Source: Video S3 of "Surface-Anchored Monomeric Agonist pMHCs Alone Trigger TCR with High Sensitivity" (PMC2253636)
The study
The authors place mouse T cells on artificial antigen-presenting surfaces of defined composition, including glass-supported fluid lipid bilayers carrying chosen peptide-MHC proteins, and test what is needed to trigger the TCR.

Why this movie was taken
It is one of a set comparing bilayers of different protein content. Primed CD4+ T cells from AD10 TCR transgenic mice, loaded with the calcium dye fura-2, were introduced onto an NTA-Ni bilayer carrying IEk-MCC (MHC class II with the agonist peptide these T cells recognise) mixed 1:1,000 with IEk-ER60 (the same MHC with an endogenous peptide). The adhesion protein ICAM-1 was also added, at one-tenth of the total protein concentration. Pseudocolour shows intracellular calcium from the 340 nm/380 nm excitation ratio (a higher ratio means more calcium); no colour key is printed, but in the usual scale blue is low and green to red is higher. Single panel, 40x oil objective, 25 °C. Frames 5 s apart, stated duration 30 min (this file has 327 frames); played at 25 times real time. No clock or scale bar.

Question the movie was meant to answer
Does intracellular calcium change in T cells on this mixed bilayer, and if so in which cells, when, and with what pattern over time?

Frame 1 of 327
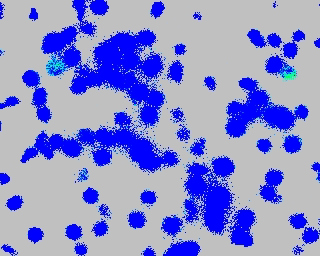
These primed CD4+ T cells are being tested for whether they can detect a rare agonist on a fluid membrane. Each cell carries the AD10 TCR, which recognises IEk-MCC, but here only about one IEk in a thousand bears that peptide and the rest carry the endogenous ER60. ICAM-1 gives the T cell's integrin LFA-1 something to grip, which should bring the two membranes close enough for TCRs to sample the mobile peptide-MHC.

In T cells generally, triggering activates Lck and ZAP-70, then PLC-γ1. The IP3 it makes empties the ER calcium store, and STIM1 then opens Orai1 channels in the plasma membrane to sustain the rise. The fura-2 ratio therefore reports that a receptor signal has got through, though not how many TCRs were engaged.

At the start, nearly all the cells rest at low calcium, both single cells and those in clumps. Primed T cells often aggregate through LFA-1 and ICAM-1, so the clumps may predate contact with the bilayer. Just two cells clearly read higher, each beside a resting neighbour. They could be early responders, but damaged cells leaking calcium inward would look similar, and their speckled ratio suggests weak dye signal. One frame cannot separate these, nor show which cells have touched the bilayer.

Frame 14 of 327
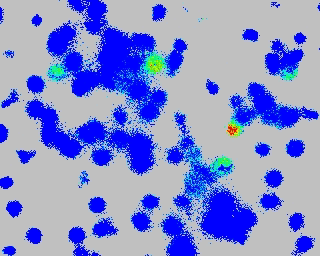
T cells have begun to raise calcium one at a time, as expected if each must find a rare agonist for itself. Over about 65 seconds, three cells at the edges of clumps leave rest. The one beside the largest clump climbs gradually for most of a minute. A second, on the right-hand clump, starts later but goes from rest to the highest ratio in view within roughly 45 seconds. The third, above the lower clump, switches on within about 10 seconds. Because all three began low, receptor signalling is likelier than prior damage, with store release probably followed by Orai1 entry.

Touching neighbours mostly stay low, so the signal is not simply spreading between cells. Weaker rises inside two clumps are harder to assign, since stacked cells blur together. Most single cells remain at rest; they may not yet have engaged enough agonist. Of the two early cells, one has risen modestly and the other is sustained, so their cause remains open.

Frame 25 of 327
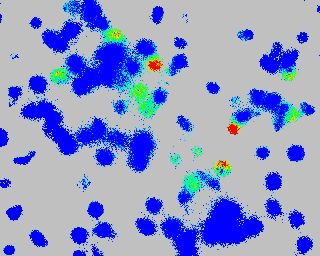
T cell recruitment speeds up over these 55 seconds, and no cell that clearly responded earlier returns to rest. At the lower tail of the largest clump one cell leaves rest within 10 seconds, and the cell touching it follows about 25 seconds later. A cell on the clump's upper edge climbs from low to high ratio in roughly 15 seconds. Another on the right-hand clump rises early, dips and recovers, while one in the lower clump climbs slowly.

The tail pair could suggest signal passing between cells, but a third cell touching them stays low, so separate triggering remains likelier.

The three responders from the last interval hold or climb further. Store release alone usually fades as pumps clear calcium, so Orai1 entry is probably sustaining them, perhaps with continued TCR engagement.

Most isolated cells, and whole clumps, still rest. Clumped cells may be more responsive or simply more numerous; contact with the bilayer cannot be judged here.

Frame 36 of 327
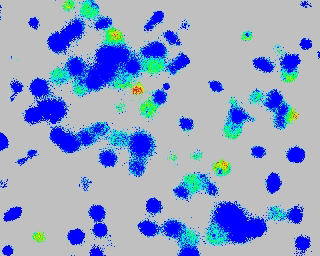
The first strong responders are now coming off their calcium peak while new cells keep joining. The highest cell on the right-hand clump drops to a moderate ratio within about 30 seconds, and the one beside the largest clump descends more gradually. Neither returns to rest, which resembles the peak-then-plateau known from other T cell work. Calcium pumps and partial inactivation of Orai1 probably trim the peak while remaining entry holds the plateau. Cells are out of step: the upper tail cell is still climbing, and the upper-edge cell holds steady.

Two isolated cells, one at the lower left and one at the upper right, rise clearly within roughly 20–30 seconds, so touching other T cells is not required. That weakens the idea that clumping is what makes cells responsive. Several cells at the top of the largest clump also switch on, and the previously silent lower clump gains a modest responder at its edge. Many cells still rest, consistent with chance encounters with scarce agonist.

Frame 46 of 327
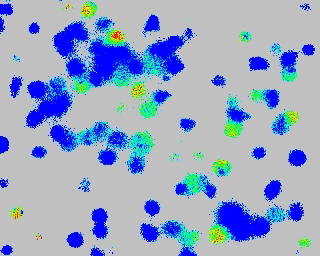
T cell recruitment continues, and one cell shows how abrupt triggering can be. An elongated, isolated cell near the lower left edge rests for most of the interval, then jumps from rest to the top of the scale within about 5 seconds and reads compact. In other T cell work high calcium is found only in slowed or arrested cells (PMC5747518), so this could be a stop response. Part of the compaction is probably optical, because calcium-bound fura-2 dims at 380 nm and less of a high-calcium cell is then displayed. Slower risers include an isolated cell at the lower right and one beside the large lower-right clump, which climbs to near the top of the scale in about 25 seconds.

A large cell in the left-hand chain also switches on as its neighbour's modest rise fades towards rest, so not every response is sustained. Brief dips shared by many cells coincide with weaker overall signal and are probably not calcium changes.

The earlier isolated responder at the lower left now reads very high through only a few specks. The first strong responder on the right-hand clump shrank in the same way at its peak and regained its area as it came down, so very high calcium is likelier than damage. With the two new isolated cells, it supports contact-independent triggering.

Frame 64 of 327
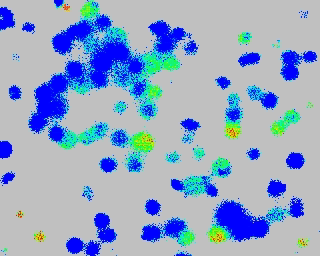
The calcium wave reaches its broadest extent, with just over a fifth of the displayed cell area raised, while established responders come off their peaks out of step with one another. The upper-edge cell of the largest clump holds its peak for about 45 seconds, then falls to a modest ratio over the next 45. The cell beside the large lower-right clump stays near the top of the scale for about 40 seconds before it too turns down. The upper tail cell drops nearly to rest, as does one in the upper-right group, so a plateau is not universal. Pumps have probably outpaced entry there, perhaps because few TCRs remain engaged.

The third tail cell, silent until now, switches on within about 15 seconds while its neighbours decline. That lag of minutes fits its own triggering better than a directly spread signal. New responders also appear at the largest clump's right side and in the right-hand pair, and the chain's large cell climbs slowly.

The abrupt lower-left responder stays near the top of the scale while its signal area contracts. The lower-right isolated cell all but vanishes at a high ratio and is then regaining area, as expected if calcium dims fura-2's 380 nm signal and later begins to fall; both remain plausible contact-independent responses. Many cells still rest.

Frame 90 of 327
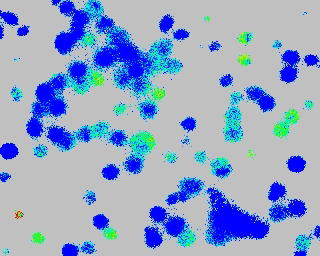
Calcium is falling in many established responders while others switch on, so the population is passing through staggered transients. The cell beside the large resting clump drops from a high ratio to a modest level in about 45 seconds, then nearly to rest; the chain's large cell peaks and declines over nearly two minutes. Pumps are probably outpacing Orai1 entry as TCR signalling weakens. The right-hand pair stays raised, so some cells sustain entry.

In the right-hand stack, the middle cell rises as its lower neighbour falls. A cell on the right of the largest clump completes a rise and partial fall, while one on its inner edge switches on and holds.

An isolated elongated cell rounds up while still at rest, then jumps to a high ratio within about 20 seconds and stays raised. Because the rounding comes first, a global calcium rise probably did not cause it; firmer contact with the bilayer might have preceded triggering. The third tail cell fades to a few high-ratio specks for about a minute, then regains its area while still raised, which fits calcium dimming fura-2 at 380 nm rather than a damaged cell. The lower-right isolated cell has also regained full size and comes down to a modest ratio, a complete contact-independent transient.

A low-calcium cell leaves the central group and stretches toward the large clump, consistent with unsignalled cells continuing to crawl.

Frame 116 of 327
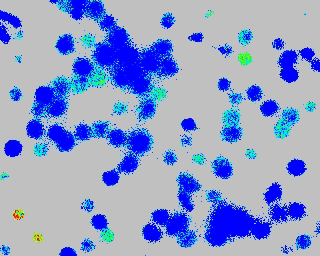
Calcium signalling is now subsiding across the population, with returns to rest clearly outnumbering new responses over these 130 seconds. The right-hand arms of the largest clump fall from a modest ratio to rest within about 65 seconds. The chain's large cell weakens gradually, then loses its last raised patch within about 20 seconds. Even the right-hand pair, earlier my example of sustained entry, now declines to a modest level. Pumps are probably outpacing Orai1 entry as fewer TCRs signal, perhaps through loss of agonist contacts or receptor downregulation; the ratio cannot tell these apart.

The timing still differs between cells, arguing against a field-wide ratio drift: the inner-edge cell stays high for most of the interval before falling, and the stack's middle cell peaks briefly. A cell at the top edge rises late, so recruitment has slowed but not stopped.

The large lower-right clump rests after nearly ten minutes, apart from the edge cell that responded earlier and is now low. Two isolated lower-left cells go against the trend: one climbs again and loses signal area as it does, while the abrupt responder stays near the top of the scale. Sustained entry could explain both, though the ratio alone cannot exclude damage.

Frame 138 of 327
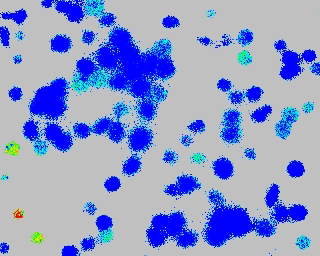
A single isolated T cell now gives the cleanest transient so far. The full-sized cell left of the largest clump jumps from rest to the middle of the scale within about 20 seconds, holds for some 15, and is back near rest by about 75. It keeps its size and dye signal, so damage is unlikely, and contact-independent triggering gains further support. Such a brief pulse probably reflects store release with little lasting Orai1 entry, perhaps from short-lived agonist engagement.

By contrast, the isolated left-edge cell switches on about 40 seconds in and climbs unevenly to a higher ratio. Its signal area falls somewhat as it does, as expected when calcium dims fura-2 at 380 nm. The two isolated lower-left cells stay high throughout; prolonged Orai1 entry and lost calcium control would look alike over this interval.

Elsewhere the decline continues: the left-hand clump returns to rest, and the inner-edge cell and right-hand pair fade further. A cell on the largest clump's upper right gives only a weak, passing rise. Near the lower clumps, a resting cell swings around its neighbour, so low-calcium cells remain motile.

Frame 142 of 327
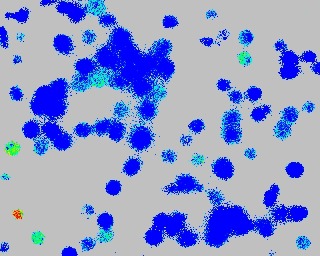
Calcium keeps draining from the few T cells still raised, and over these 20 seconds no resting cell clearly begins a new response. At the lower-left edge of the largest clump, one modestly raised cell steps down toward rest. Its immediate neighbour only wavers and ends slightly higher, too little to call a new pulse. The two probably follow separate balances of calcium entry and pumping rather than sharing a signal. The upper cell of the right-hand pair also settles closer to rest.

The isolated left-edge cell, climbing until recently, eases from its peak but stays well above rest. One of the high lower-left cells drops to about half its ratio in the last 10 seconds and its signal area recovers a little, so it can still clear calcium, which argues against an irreversibly damaged cell. The other stays near the top of the scale, and for it sustained entry and damage remain open.

Most cells, including the large lower-right clump, remain at low calcium.

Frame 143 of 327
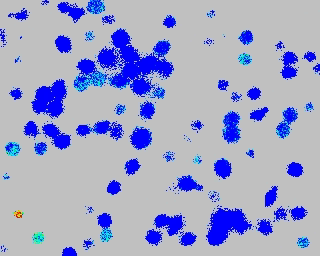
The T cells probably did not change their calcium much in these 5 seconds. Nearly every cell gets a sharper outline, a smaller signal area and, where it was raised, a lower ratio all at once, which points to refocusing or a changed signal cutoff rather than pumps in separate cells acting together. I would therefore not count the drops in the isolated left-edge cell or the cell at the largest clump's lower-left edge as calcium clearance.

The relative pattern survives: that edge cell and its neighbour remain modestly above the resting cells around them, and one lower-left cell stays very high. No resting cell switches on.

The largest clump and the resting clump to its left now resolve into mostly rounded cells lying side by side, so blur probably explains more of their earlier merging than the stacking I suggested. Displayed signal area therefore depends on focus as well as on the ratio, and is not a measure of true cell size.

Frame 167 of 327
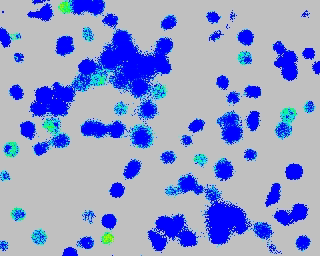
Several T cells now show repeated calcium pulses, so the general decline did not mean signalling had ended. The isolated left-edge cell rises, returns fully to rest, then jumps within about 20 seconds to a higher peak roughly a minute after the first, and is falling again. The upper cell of the right-hand pair and a cell at the top edge also rise, subside and rise again. In work on Jurkat T cells such oscillations arise as IP3-receptor release and CRAC channel entry both wax and wane (PMC10641176); renewed TCR engagement could look similar. The different timings argue against an imaging cause.

One cell of the left-hand chain switches on for the first time and stays raised for over a minute while its neighbours remain near rest, so recruitment continues too.

The lower-left cell that had stayed near the top of the scale falls to a modest ratio, and its signal area grows by about half as it does. It has kept the ability to clear calcium, so its long high phase was probably sustained entry rather than death. The large lower-right clump still rests.

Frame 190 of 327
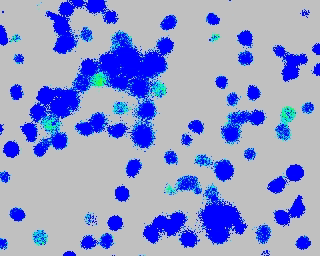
Separate T cells keep firing calcium pulses, with no common rhythm. The cell at the largest clump's lower-left edge sinks to a modest ratio, then climbs within about 35 seconds to its highest level and is already falling, while its touching neighbour stays low. The full-sized isolated cell above the large lower-right clump jumps from rest to near the top of the scale within about 5 seconds and is back at rest some 15 seconds later. A spike that sharp probably reflects store release with little Orai1 entry.

Other cells stop. The isolated left-edge cell falls to rest within about 20 seconds and stays there for over 90, so its oscillation has ended or paused. The highest lower-left cell declines to near rest over about 75 seconds as its signal area returns to that of a resting cell, so after more than ten minutes of high calcium it is evidently intact.

The left-hand chain's late responder stays raised, and the upper cell of the right-hand pair dips and recovers; both probably retain some entry. Resting cells keep crawling, several joining neighbours without switching on, so contact alone does not trigger them.

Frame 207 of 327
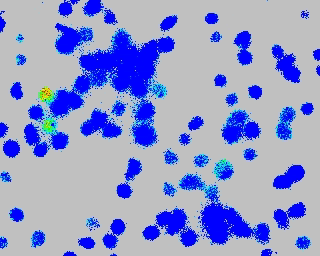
A T cell at the upper-left edge of the left-hand clump fires one of the most abrupt responses so far, going from rest to the top of the scale within about 5 seconds. It falls to an intermediate ratio 5 seconds later, then climbs again over the next half minute. That sequence fits a burst of store release followed by continuing Orai1 entry. Its touching neighbours stay at rest, again arguing against spread. The cell's signal area shrinks at the peak and then enlarges, probably because high calcium lowers fura-2's 380 nm signal.

Below it, the chain's late responder climbs higher after more than four minutes raised, so entry there is well sustained. By contrast, the cell at the largest clump's lower-left edge drops almost to rest within 15 seconds, and the right-hand pair's upper cell later subsides. The second isolated lower-left cell, raised since the first minutes of the movie, also reaches rest at full size, so it too was alive.

The isolated cell above the large lower-right clump rises modestly in the last seconds, so its earlier spike was not its only response. Most cells still rest.

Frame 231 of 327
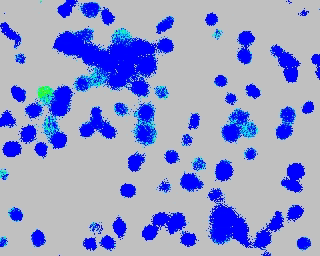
The T cells at the left-hand clump show two ways of ending a response. The abrupt responder climbs back to the top of the scale within about 20 seconds, then declines over the next 80 to an intermediate ratio, so entry probably still partly offsets the pumps. The chain's late responder, raised for about five minutes, falls nearly to rest within about 40 seconds; it later lengthens and rises slightly. Such a quick fall suggests that Orai1 entry largely shut off, though a lost agonist contact is only one possible cause.

New pulses remain modest. In the three-cell group above the isolated responder, the lower-right cell rises from rest within about a minute and partly fades, while the isolated cell itself is back at rest within 40 seconds. The right-hand pair's upper cell rises again for about a minute. Both touching cells at the largest clump's lower-left edge rise weakly together, so a shared influence cannot be excluded there.

Resting cells join the largest clump without switching on.

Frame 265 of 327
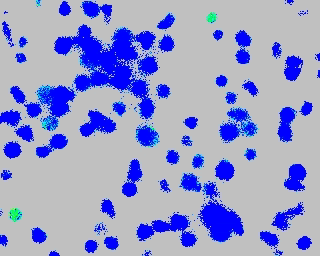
Two isolated T cells become the strongest responders as several clump cells quieten, so at this late stage touching other T cells is clearly unnecessary. The lower-left cell is the one that jumped to the top of the scale about 16 minutes earlier and then recovered, so a T cell can be triggered again after a long rest. It leaves rest within about 10 seconds and stays raised for some two minutes, wavering before a late peak in a way that fits Orai1 entry and pumping shifting against each other. The upper-right cell gives a weak pulse of about half a minute, returns to rest, then rises to a higher peak nearly two and a half minutes in; its signal area shrinks as expected when calcium lowers fura-2's 380 nm signal.

The chain's late responder surges again within about 30 seconds and is back near rest 25 seconds later, so its earlier fall was a pause rather than a lasting shut-off of entry. The three-cell group's lower-right cell also pulses again, more strongly, before subsiding, and the large cell below the largest clump gives three short rises. Stores probably refill between such pulses.

The abrupt responder fades unevenly, and the pair at the largest clump's lower-left edge returns to rest. The large lower-right clump remains silent.

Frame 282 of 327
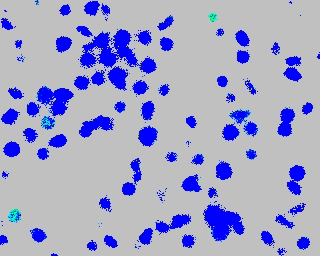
The few T cells still signalling now waver between partial falls and renewed rises, while the rest of the population stays quiet. The isolated lower-left cell drops from a high ratio almost to rest within about 25 seconds, stays low for some 30, then recovers to an intermediate level. The isolated upper-right cell only dips, so entry there probably keeps closer pace with the pumps. Beside the left-hand clump, the chain's late responder peaks modestly, falls within about 10 seconds, then partly rises again, whereas the abrupt responder above it fades nearly to rest. Repeated Orai1 entry with store refilling, or intermittent TCR engagement, would each fit.

The last frame is more sharply focused, so the largest clump's apparent break-up and slight ratio changes are not reliable. Before that, though, a resting cell had already detached from the clump's upper-left edge, showing that low-calcium cells remain motile. No silent cell clearly joins, and the large lower-right clump still rests.

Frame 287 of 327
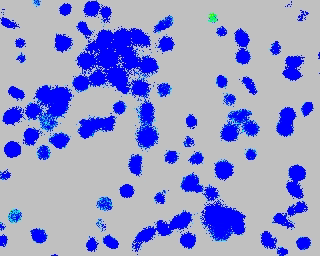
The T cells that still signal keep independent time, and one more cell begins to leave rest. An isolated cell up and to the right of the lower-left responder starts at rest and shows a faint rise by the end of the interval. It reads an intermediate ratio for one frame only, and in that frame the whole field is more sharply focused. A very brief store release could produce this, but the height of that flicker is not reliable; the faint rise on either side of it is.

The lower-left responder itself recovers to a high ratio, then drops sharply within about 5 seconds and stays low after focus returns, so that fall is probably real. The isolated upper-right cell climbs overall, so its entry probably exceeds pumping. The chain's late responder and the upper cell of the three-cell group remain only modestly raised.

The largest clump's apparent re-merging is focus blur. Most cells, including the large lower-right clump, still rest.

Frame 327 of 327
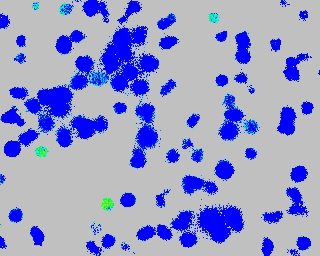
T cells are still being triggered one by one as the movie ends, more than 25 minutes in. The isolated cell below the left-hand chain leaves rest within about 35 seconds and stays raised, reaching its highest ratio late. The cell that had begun to flicker gives another single-frame rise, then climbs within about 25 seconds and wavers at a raised level until the end, so its first weak rises preceded a sustained response. Orai1 entry is probably holding both up.

The lower-left responder falls to rest, pulses once more for about 45 seconds, and then stays at rest. The isolated upper-right cell drifts down nearly to rest, then fires two separate pulses, each rising within about 10 seconds and fading. One cell at the largest clump's lower-left edge rises only weakly near the end. Unsignalled cells keep crawling, one stretching away from that clump's top.

Overall, calcium rises in individual cells as unsynchronised, often repeated pulses, while most cells, including the large lower-right clump, rest. Attributing this to rare agonist requires comparison with ER60-only bilayers.

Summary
Each T cell scans mobile peptide-MHC, probably gripping ICAM-1 through LFA-1. In T cells generally, TCR signalling empties ER calcium stores and opens Orai1, while pumps restore rest.

Nearly all cells start at low calcium. Over the first minute a few, mostly at clump edges, switch on. Recruitment then quickens, and at about 5 minutes just over a fifth of the displayed cell area is raised, with some cells near the top of the scale. Cells rise within 5 seconds to a minute, then fall at different times; some hold a plateau. By 9–12 minutes the wave has largely subsided.

From then until the end, at about 27 minutes, a few cells fire separate and often repeated pulses. An abrupt responder in the left-hand clump appears near 17 minutes, and isolated cells dominate after about 20 minutes. Several isolated cells whose signal shrinks to bright specks at high calcium later return to full size at rest, so they were not dying. Low-calcium cells keep crawling and joining neighbours. Most of the large lower-right clump stays at rest throughout.

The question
Yes: calcium rises in a subset of T cells, both clumped and isolated. The pattern is an asynchronous early wave, then sparse pulses, some brief, some sustained and some repeated. Frame 1 shows rest, frame 64 widespread signalling and frame 142 its decline. Frames 231 and 327 show scattered late activity; frames 143–167 and 232–265 show repeated pulses. Sudden field-wide shrinkages, such as frames 143, 215, 282 and 286, are focus changes.

The movie answers this clearly for whether and when calcium changes, but only partly for which cells, because focus shifts and merged clumps hide individuals. In the companion movies, cells on GFP-HisTag alone stay at the scale's floor throughout, whereas agonist mixed with GFP-HisTag or with IEk-HSP70 gives a similar early wave. That supports agonist as the trigger, and argues against the nickel lipid, which can itself raise calcium in Jurkat T cells (PMC7859345). In other work IEk-ER60 alone did not raise calcium in T cells of a related specificity (PMC10626418). Agonist contact is still invisible here, and I saw no ER60-only or ICAM-1-only bilayer.

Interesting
1. The early wave fades although single cells remain excitable. It fades in the companion agonist movies too, so ER60 and ICAM-1 are unlikely to be the reason. TCR downregulation, lost agonist contact or Orai1 inactivation could explain this. I am fairly sure of the decline, but not of its cause. Adding fresh cells late to the same bilayer, and checking dye loss with ionomycin, would separate cell adaptation from bilayer or dye changes.

2. Some cells pulse repeatedly, including the left-hand chain's late responder, the isolated left-edge cell and a lower-left cell that fires near 4 minutes, recovers, and fires again near 20. This could reflect store refilling, intermittent TCR engagement or, late on, the spontaneous Orai1 activity seen in T cells without antigen (PMC5747518). I am confident of the repeats. Imaging labelled agonist alongside calcium, with Orai1 block, would test these.

3. Raised cells often touch silent ones, and most of the lower-right clump never responds. Signal apparently does not spread, but some clumped cells may not reach the bilayer, and small rises may fall below the scale's floor. I am moderately sure. Interference reflection imaging would show contact, and ionomycin would show whether silent cells can report calcium.

